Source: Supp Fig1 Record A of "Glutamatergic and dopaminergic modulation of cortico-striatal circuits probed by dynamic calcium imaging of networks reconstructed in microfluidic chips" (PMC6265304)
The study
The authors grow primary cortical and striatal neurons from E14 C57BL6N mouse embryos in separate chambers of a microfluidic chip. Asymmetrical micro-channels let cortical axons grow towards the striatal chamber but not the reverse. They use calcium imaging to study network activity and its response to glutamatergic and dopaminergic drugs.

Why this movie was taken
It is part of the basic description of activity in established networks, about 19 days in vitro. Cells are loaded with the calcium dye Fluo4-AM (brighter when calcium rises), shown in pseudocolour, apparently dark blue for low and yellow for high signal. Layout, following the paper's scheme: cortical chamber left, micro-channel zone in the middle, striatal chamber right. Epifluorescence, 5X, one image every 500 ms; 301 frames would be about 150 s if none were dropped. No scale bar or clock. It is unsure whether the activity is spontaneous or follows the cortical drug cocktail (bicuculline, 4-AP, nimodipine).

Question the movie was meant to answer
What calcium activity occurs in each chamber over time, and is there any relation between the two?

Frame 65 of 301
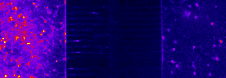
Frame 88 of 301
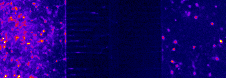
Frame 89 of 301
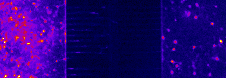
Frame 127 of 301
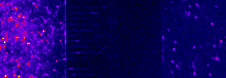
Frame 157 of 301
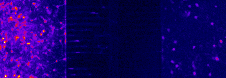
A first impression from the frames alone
The late response seems to skip bursts that closely follow an effective one. Seen: late rises were noted after bursts at 13, 65, 158, 231 and 267, but no separate late rise was noted after those at 79, 89, 176 and 184; the cell declined through the last two. The skipped bursts came about 7 to 13 s after the last effective one, while the burst at 267, about 18 s after, worked. Inference: this resembles a refractory period between about 13 and 18 s, as expected if stores must refill or receptors recover. Alternatively, the skipped bursts were simply too short (about 2 s or less), so too little glutamate was released. Gap and burst length are confounded here.

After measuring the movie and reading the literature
Late cell's skipped bursts were probably just short
A slow cell that seemed to ignore brain-cell bursts coming soon after a big one probably still added a small delayed response to at least one of them, so short burst length explains the pattern better than a recovery pause.

The first reader saw a striatal cell that brightens seconds after cortical bursts, but apparently not after bursts that closely follow an effective one. It suggested a refractory period of 13-18 s, or else that the skipped bursts were too short. The deciding test, equal bursts at varied gaps, cannot be done here: short bursts are always close ones.

The late cell is real. It responds to 5 of 5 long bursts, peaking 7.5-9.5 s after onset, when most neighbours half-rise within about 1 s. It is not stray light: the fast cell beside it jumps 60 units at onset while it does not move. One second cell behaves alike.

None of the four close bursts gives a separate peak in this cell, so the reader described what is visible. But the decay hides something. After the cluster at 158, 176 and 184, half-decay is 21 and 25 frames in the two cells, about twice or more that of isolated events, and longer than after the larger response to burst 65. Using each cell's own isolated responses as template, burst 176 receives 12-17 units, 41-59% of the response to 158, in 2 of 2 cells with 3 of 3 templates. In the first cell the decline visibly stops, then resumes; in the second it does not do so clearly.

This is not proof of a bump. A decay stretched 1.9-3 times, with no response to 176, fits as well or better in 3 of 6 comparisons. The bursts at 89 and 184 add almost nothing, and 79 depends on the template.

Burst length orders the amplitudes well: Spearman 0.95 and 0.80 over nine bursts, and it holds within the close and within the long bursts. With gap held fixed it stays 0.94 and 0.85; with length held fixed, gap has the wrong sign for refractoriness. One fact goes against length alone: equal 5 s bursts at 158 and 231 gave 34 then 20, and 32 then 10, while six fast cells kept 82-99%. Slow depression, rundown, or the background step at 244 could each contribute.

No comparable cell was found in five other movies, so repetition is untested.

The paper does not show this; its Methods say slow astrocyte activity was removed. Glial identity and mechanism are untested. Known astrocytes peak 6-8 s after afferent stimulation, and their responses grow with stimulus duration in vivo, though not between 1 and 2 s trains in slices. An absolute refractory period is unsupported and unlikely, not excluded; the finding is most likely ordinary.

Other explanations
1. Absolute refractory period of 13-18 s. For: no separate peak after 4 of 4 close bursts. Against: extra signal placed at 176, 9 s after the onset of 158, in 2 of 2 cells. It survives only if the long decay after 158 is intrinsic. About 10%.
2. Slow partial depression on top of duration dependence. For: weaker responses to 231 and 267 in 2 of 2 cells, while six fast cells gave 0.82-0.99 for 231/158 and 0.63-0.94 for 267/13. Against: 176 gets 41-59% of the 158 response for 40% of its length; partial gap correlation has the wrong sign. Rundown and the frame-244 background step confound it. About 15%.
3. Slower decay after 158, with no response to 176. For: stretched decay fits as well or better in 3 of 6 comparisons. Against: it must be 1.9-3 times slower, while the larger event after 65 decayed faster; A's fall-flat-fall shape (1 of 2 cells). Burst 176 prolonging release would look the same and would still count as a response.
4. Leakage from neighbours: no step in A or B at onsets. About 1%.
5. Display or splice artefact: no duplicate frames; palette decodes within 1.5 levels. The step at 244 could affect late bursts only.

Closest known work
Nearest: PMC7378834 (opened). Mouse cortical astrocytes in vivo respond several seconds after stimulus onset, and the number responding rises sigmoidally with stimulus duration (half-maximum 7.5-9.5 s). Same: delay and duration dependence. Differs: in vivo, known astrocytes, population counts, 2-3 min between trains. PMC3314995 (opened): thalamic astrocytes peak 6.4-7.9 s after afferent stimulation, near the 7.5-9.5 s here; but their amplitude did not differ between 1 and 2 s trains, which speaks against a simple duration rule. PMC9208011 (opened): neuron-astrocyte cultures; passages read do not address refractoriness. PMC10278990 (abstract only): astrocyte soma as integrator. Left as new: only that two unidentified striatal cells do this in a cortico-striatal chip.

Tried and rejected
Palette decoded to intensity; several radii and rings; parametric kernel and three empirical templates; stretched-decay rival, which was not rejected; leak control; chamber-wide search (A, B and four weaker clusters); rise-lag scan of other movies, whose background-subtracted version failed its own control and was dropped. Movie D onset table not used. My first draft called the refractory reading refuted; a check showed that was too strong. Searches found no direct report of astrocyte refractoriness.

